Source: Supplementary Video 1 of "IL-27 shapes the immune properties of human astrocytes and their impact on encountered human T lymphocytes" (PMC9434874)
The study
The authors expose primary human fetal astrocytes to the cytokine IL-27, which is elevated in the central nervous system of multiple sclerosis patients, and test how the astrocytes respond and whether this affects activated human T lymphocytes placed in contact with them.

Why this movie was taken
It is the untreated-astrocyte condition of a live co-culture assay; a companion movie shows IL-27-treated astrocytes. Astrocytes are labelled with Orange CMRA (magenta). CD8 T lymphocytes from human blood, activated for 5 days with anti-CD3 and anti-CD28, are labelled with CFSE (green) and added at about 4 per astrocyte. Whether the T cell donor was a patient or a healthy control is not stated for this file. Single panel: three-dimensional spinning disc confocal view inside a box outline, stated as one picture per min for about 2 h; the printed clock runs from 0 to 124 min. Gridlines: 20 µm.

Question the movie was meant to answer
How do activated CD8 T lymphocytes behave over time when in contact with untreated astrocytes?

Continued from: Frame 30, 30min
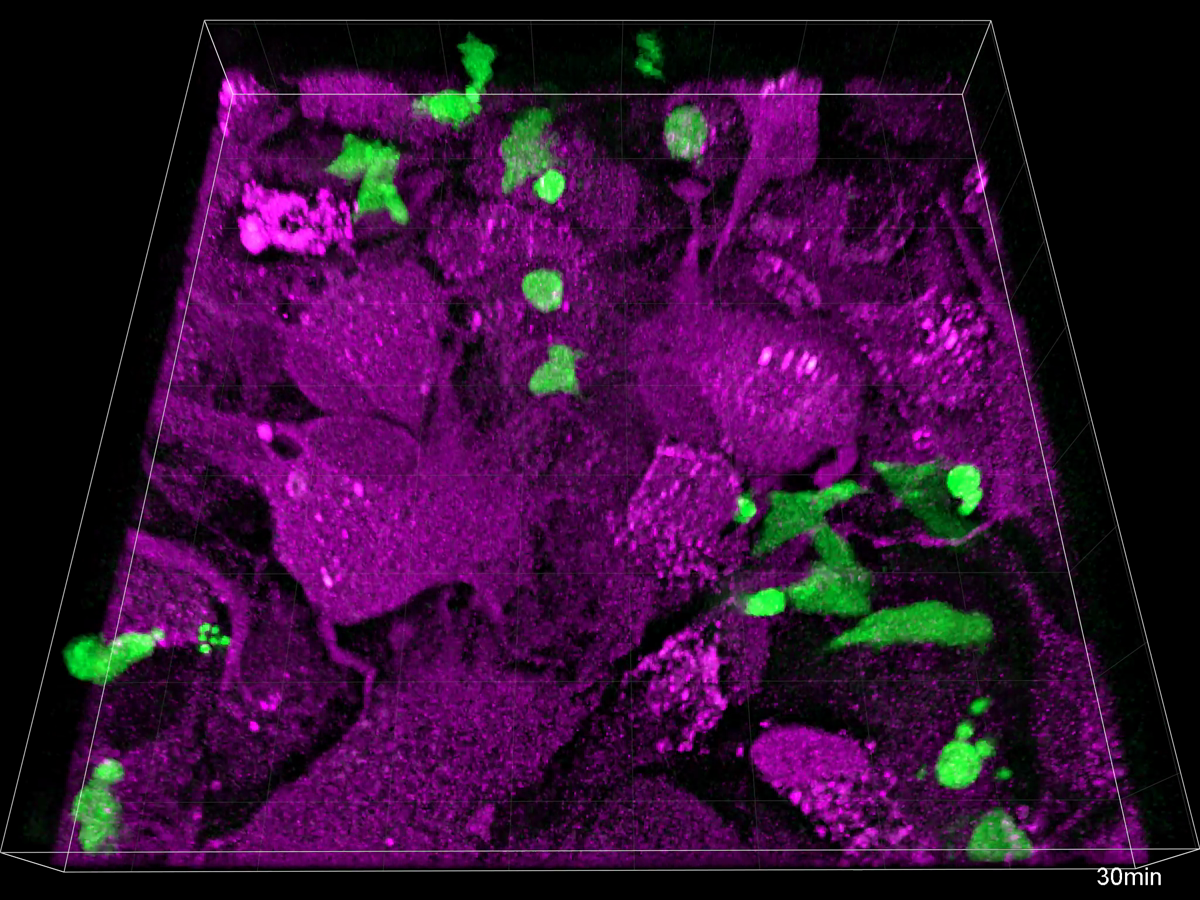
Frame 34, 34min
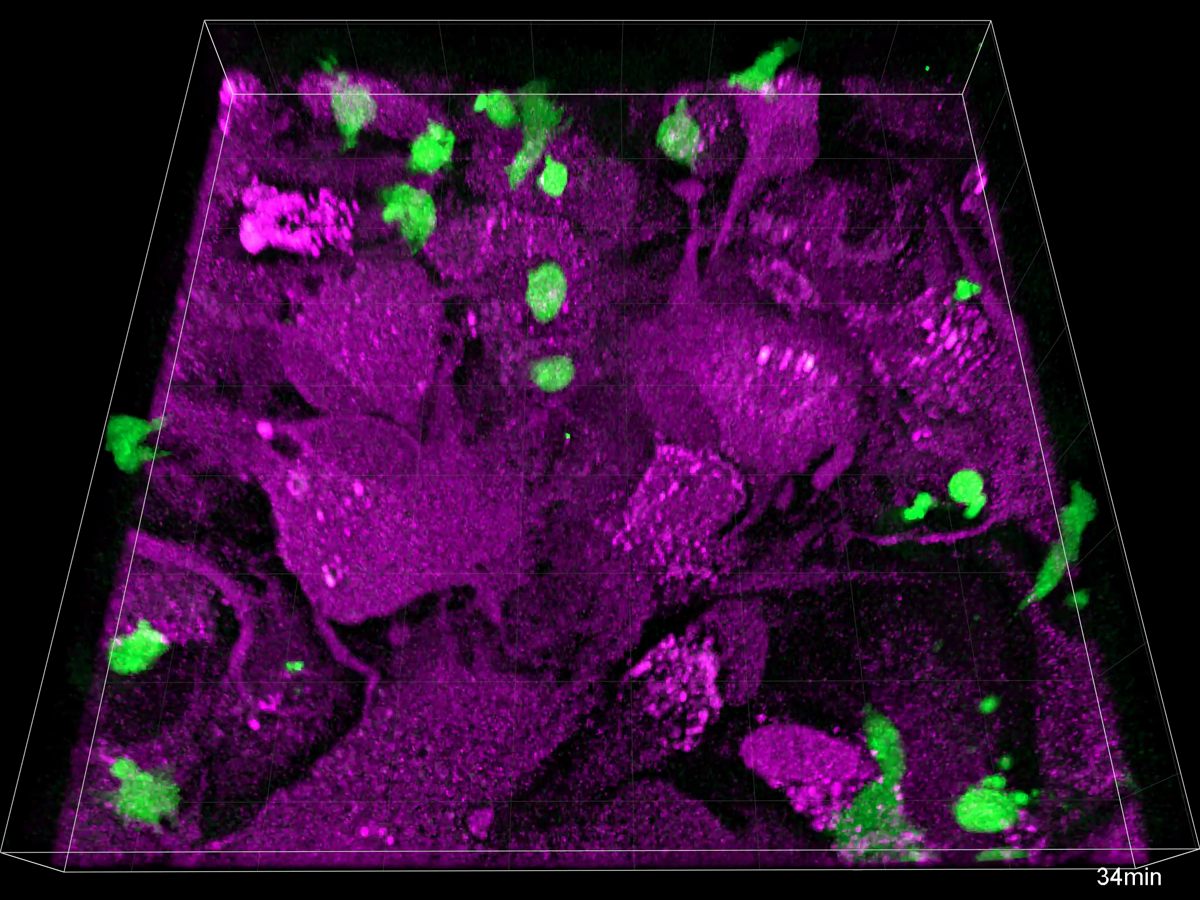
The gathered CD8 T cells disperse within about three minutes, so even a crowded contact on untreated astrocytes does not hold them. By 32 min one cell has a broad front and thin tail. It covers about 27 µm in two minutes to the oval astrocyte and slides along its side by 33–34 min, as expected from actin pushing ahead and the rear contracting. Others, probably including the long cell, move out past the edge of the field, overlapping too closely for certain tracking.

Not every bright knob belongs to a uropod. One moves alone from the square astrocyte along the thin process to the small budded sphere. The larger knob becomes an elongated bright body beside the dim cell at 32–33 min, so it may be a small separate T cell.

The larger budded sphere shifts as the T cell passes, leaving one fragment behind, which supports loose attachment. At the opposite edge, the T cell stays by its astrocyte while its CFSE beads travel on over the neighbouring astrocyte as a dwindling cluster. Something other than that T cell is therefore moving them, perhaps an unlabelled cell. Two compact T cells farther back change shape but stay in place. Astrocyte bodies remain still, though the central astrocyte's processes have shortened to a rounded stump.

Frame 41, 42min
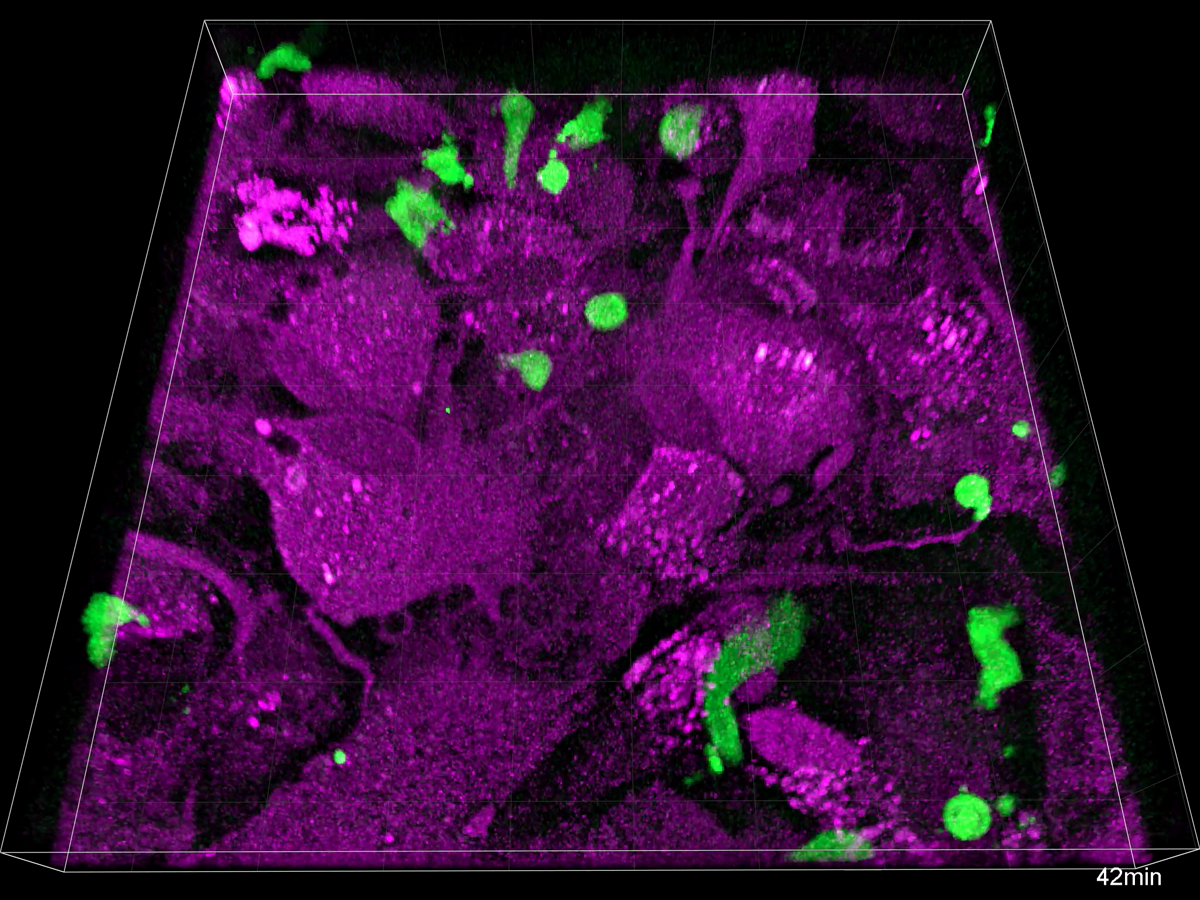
The CD8 T cells resume scanning around the oval astrocyte, still crossing untreated astrocytes without arresting. Two overlapping cells separate there by 38 min. One stretches across the oval astrocyte at 40 min, spans the gap to the granular astrocyte a minute later with its tail still beside the oval one, then bends around the granular astrocyte. Its rear probably stays attached until the front gains new adhesion. The other heads into the open gap, reshaping its front each minute, so vigorous protrusion does not require a large astrocyte body beside it.

The small CFSE knob slips around the small budded sphere and leaves by 41 min, supporting a separate body; it may crawl or drift. The larger sphere becomes smoother as fewer fragments cling to it, but keeps its CFSE, so lysis is still not evident.

Farther back, one compact cell moves just over a cell diameter, briefly elongating, and another extends a narrow projection, again suggesting pausing. At the edges, several T cells leave view.

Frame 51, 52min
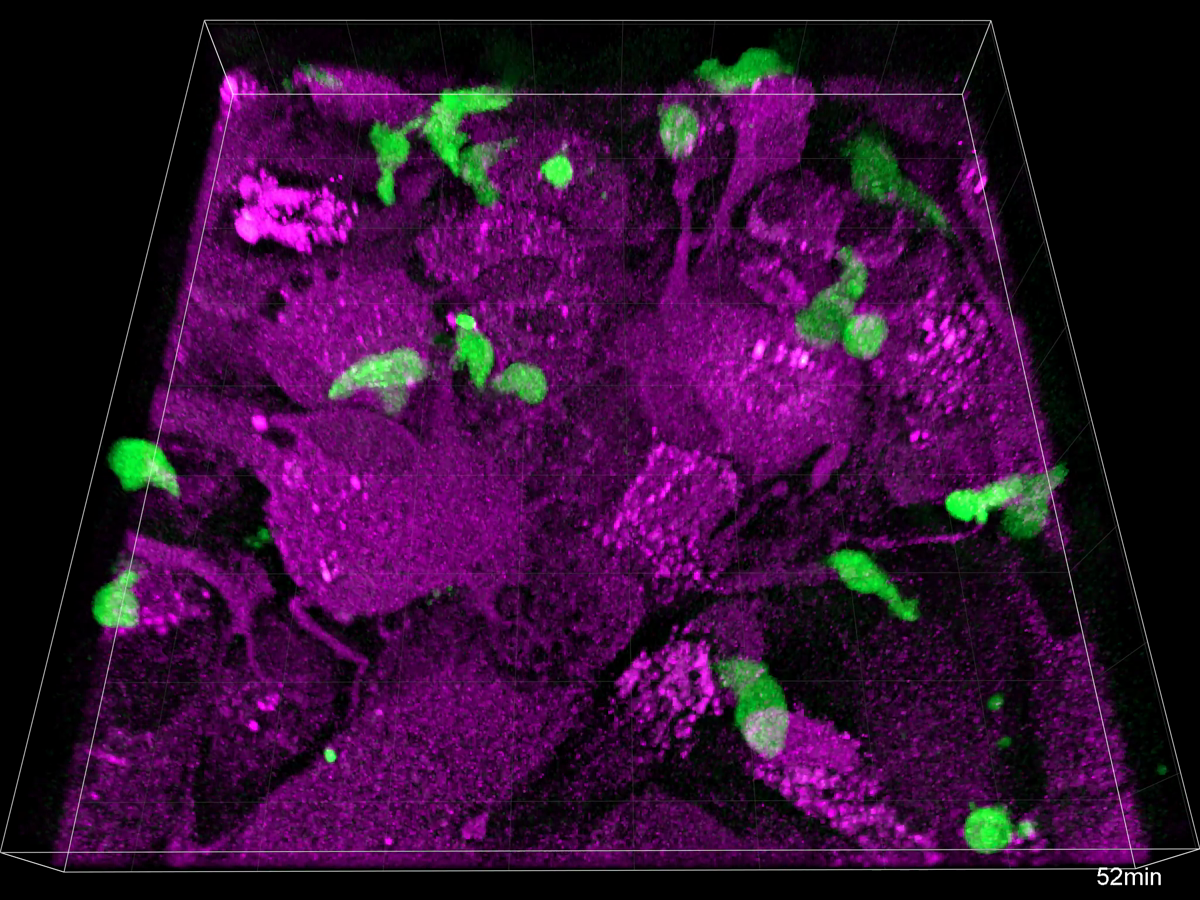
The CD8 T cells keep scanning, but one now swings back and forth for several minutes at the junction of two astrocytes. It climbs the oval astrocyte by 45 min and reaches the granular astrocyte at 46 min. It then draws back and rounds on the oval one by 48 min, stretches to the granular astrocyte again at 49–50 min and shortens by 52 min. Its rounded end stays on the oval astrocyte from 48 min, so that end is probably anchored while the front probes. Oscillation about one attachment point matches the 'dancing' behaviour described for CD8 T cells on human astrocytes (PMC8100528).

The cell that had bent around the granular astrocyte probably flattens into the open gap, branches at 45 min, then moves to the larger budded sphere and out of view. The gap cell settles into a broad front and thin tail, advances toward the fine process, then slows.

Farther back, a long-stationary compact cell skirts the central astrocyte, roughly 50 µm in ten minutes while staying compact, and meets another T cell. This directly supports pausing. Two other compact cells hold; one has kept to the same small granular astrocyte for about 40 min, a stable contact rather than a crossing. Astrocyte bodies remain intact.

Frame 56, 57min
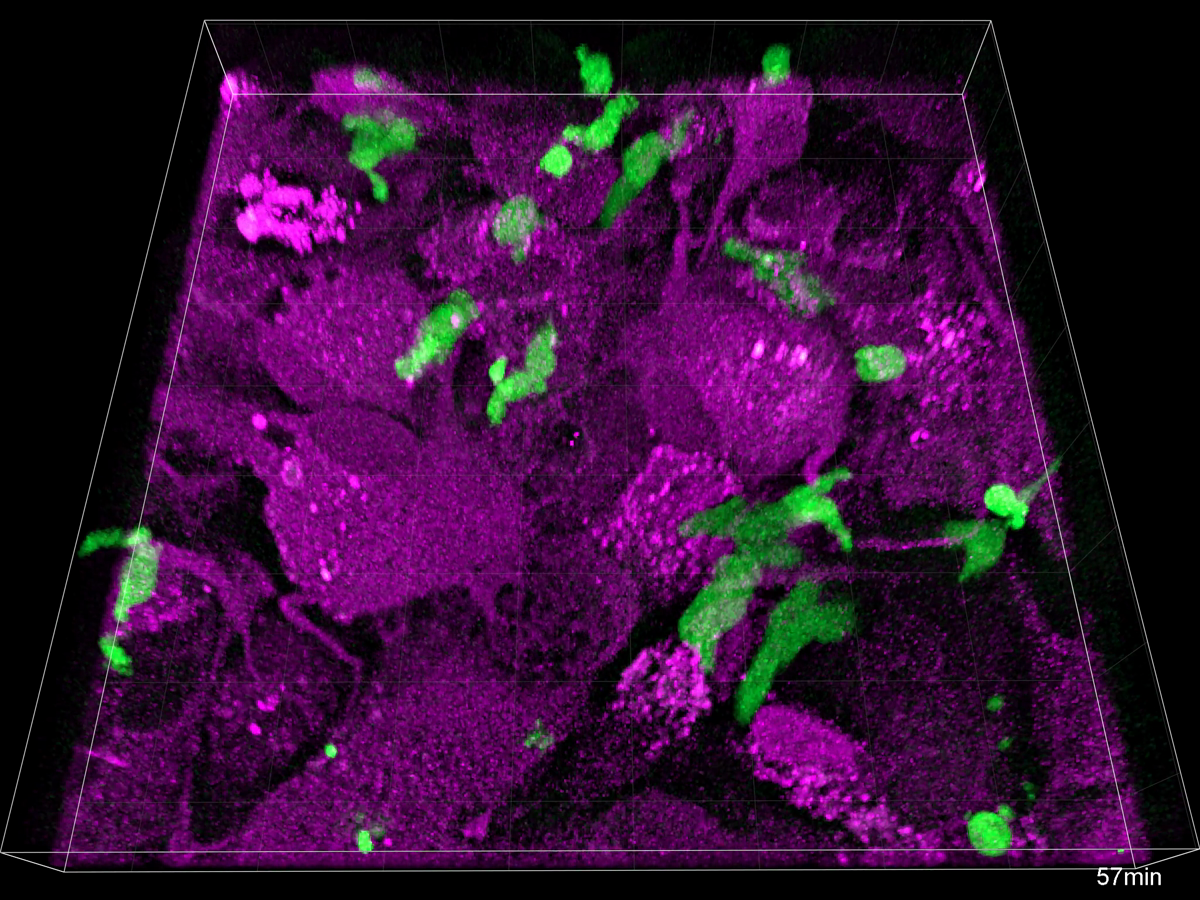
The CD8 T cells release the junction they had occupied and gather between the granular, square and large central astrocytes, so prolonged contact there was still not arrest. By 53 min the junction cell has let go of the oval astrocyte and stretched from the granular one toward the square one. It lingers there, probably rounding at 56 min before lengthening again. A newcomer crosses the oval astrocyte and reaches the gap within three minutes.

Another T cell, if correctly followed, slides down the central astrocyte's edge and meets the gap cell by 55 min. Their merged outline sprouts several arms, probably from overlap plus competing actin fronts. Adhesive surface or local chemokine might draw cells here, but chance encounters could suffice.

A further T cell holds at the small budded sphere for about five minutes, its body on one side and a thin tail on the other, and the sphere sits several micrometres outward of its former place. The T cell straddling it probably pushes it.

Farther back, the compact cell leaves the small granular astrocyte by 53 min, so even about 40 min of contact was reversible. The rounded cell beside the central astrocyte barely moves as its neighbour leaves, so nearby T cells share a substrate yet differ in motility. Astrocyte bodies remain essentially still.

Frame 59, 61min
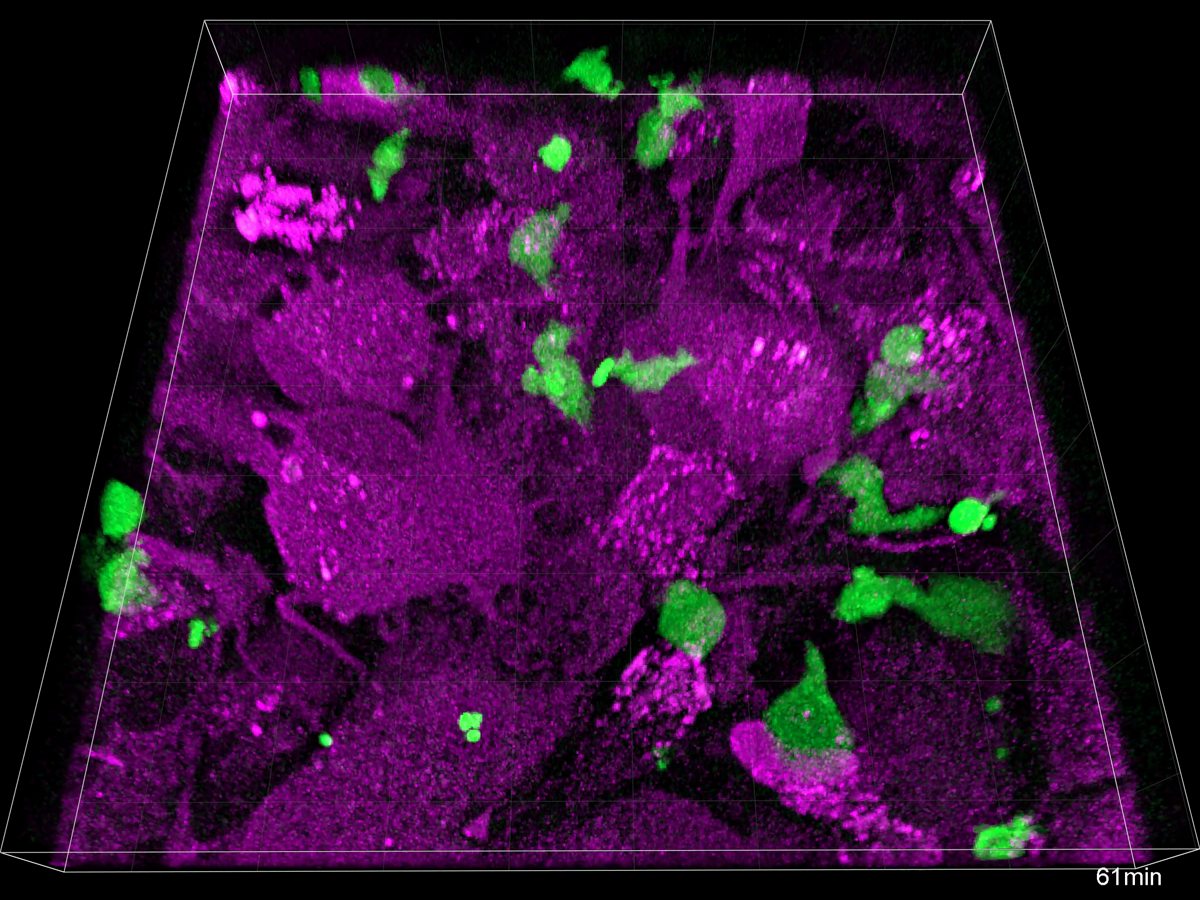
The CD8 T cells break up their gathering between the granular, square and large central astrocytes within about three minutes, so this crowd was again transient. By 60 min one has rounded up against the granular astrocyte, where it stays, probably pausing. Another aims a broad front at the oval astrocyte and spreads over its edge by 61 min with a tapered tail behind, consistent with actin leading and the rear contracting. The rest head into the open gap as a bright lobe joined to a dimmer broad one, either one stretched cell or two in contact.

The T cell by the small budded sphere passes the thin process and stretches toward the central astrocyte, its tail still near the sphere. Farther back, two T cells overlap until 60 min, then part, one reaching the central astrocyte. Another slides along that astrocyte to the stationary compact cell.

A small CFSE bead cluster crosses the flat astrocyte while a neighbouring bead barely moves. Bulk flow alone is therefore unlikely, unless that bead is stuck; an unlabelled cell might carry the cluster. The larger budded sphere turns irregular again, favouring continued blebbing.

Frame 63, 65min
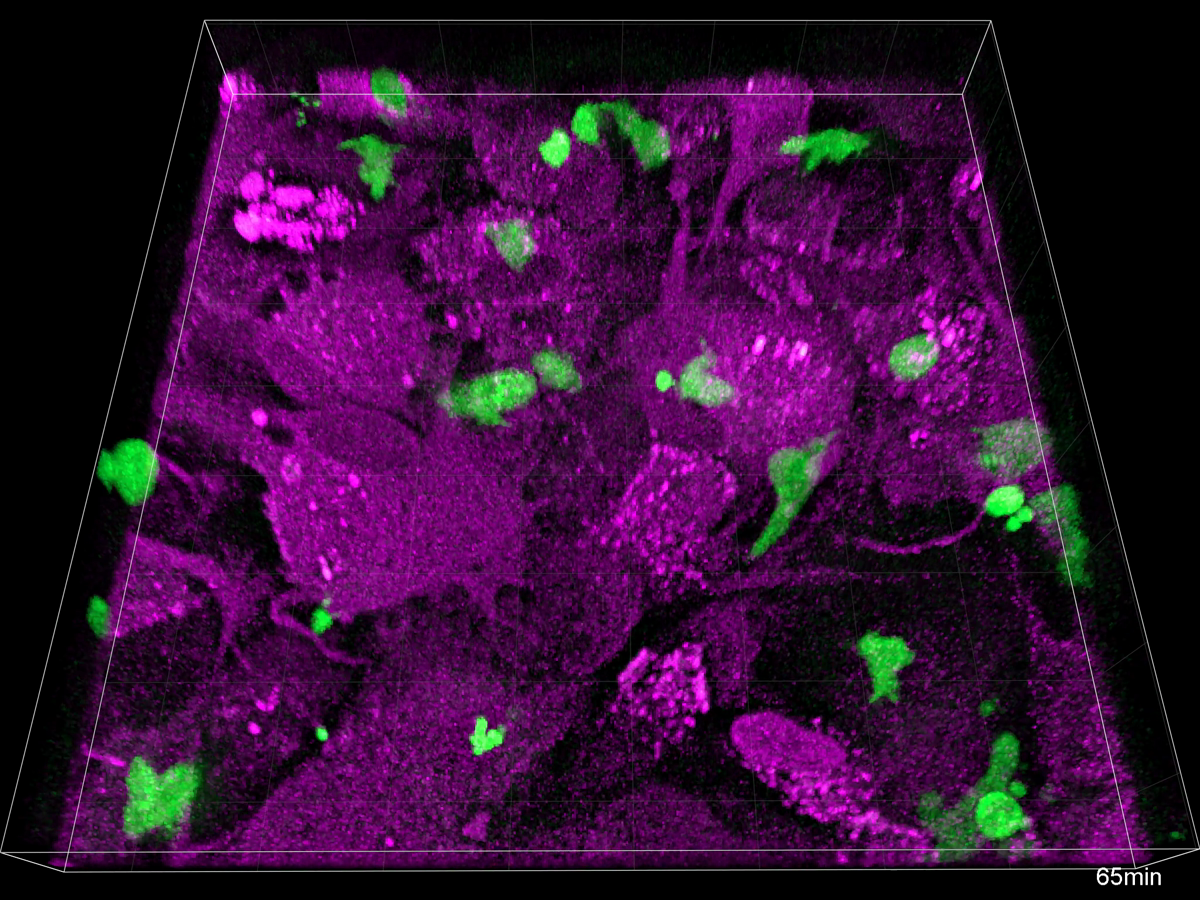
The CD8 T cells leave the gap between astrocytes by separate routes. The bright and dim lobes prove to be two T cells: they part at 62 min, and the dim one stretches out, gathers its body ahead of a narrow tail and reaches the larger budded sphere by 64–65 min. The bright one follows slowly, reshaping compactly, so cells sharing a substrate again differ in speed.

The T cell on the oval astrocyte crosses it and is gone by 65 min, leaving the astrocyte intact. The rounded cell's pause ends within a minute. It elongates off the granular astrocyte, reaches the central astrocyte's edge by 63 min and slows there with its tail trailing, perhaps still anchored.

The cell by the small budded sphere reverses: its bulk flows into the end that remained there, then beyond. As it passes, the sphere shifts and the thin process's tip follows, suggesting that the two are tethered and were displaced by the passing T cell. At the opposite edge, a newcomer spreads broadly, while the neighbouring compact T cells barely travel.

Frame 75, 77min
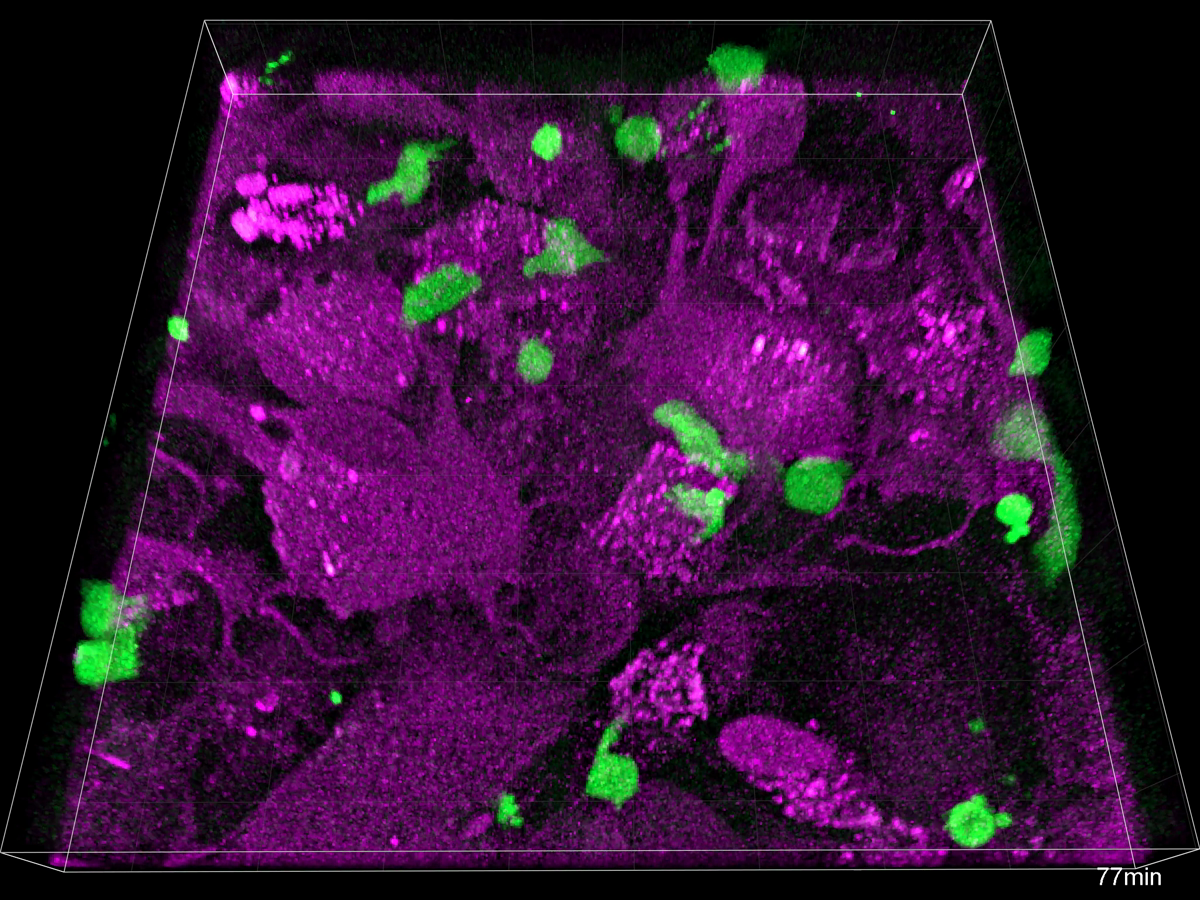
The CD8 T cells combine brief crossings of untreated astrocytes with longer stays, showing how variable their motility is on one substrate. The slow cell in the open gap reaches the oval astrocyte by 69 min, spreads over it at 71 min, and by 73 min pours off the far side. If correctly followed, it is a smooth rounded body at 76 min and sends a thin arm toward the granular astrocyte at 77 min. The arm is therefore a new probe, not a lagging tail. Another T cell spreads through the oval astrocyte's granular end at 70–71 min and is gone from it by 73 min.

The T cell at the central astrocyte's edge keeps within about 10 µm for the whole 12 minutes. Its tail retracts, another extension appears on the opposite side at 73 min, and it rounds up again, so it holds its contact with protrusion still active. The cell on that astrocyte's body stays put until 71 min, then slides to the square astrocyte with its small CFSE knob, which is probably tethered to it.

Another rounded cell creeps steadily off its granular astrocyte, so compactness does not exclude crawling. The larger budded sphere changes by 73–77 min: its CFSE becomes a rim around a dimmer centre, as if a vacuole or cleared space had formed, though the rim remains bright and unlysed. Astrocyte bodies stay intact.

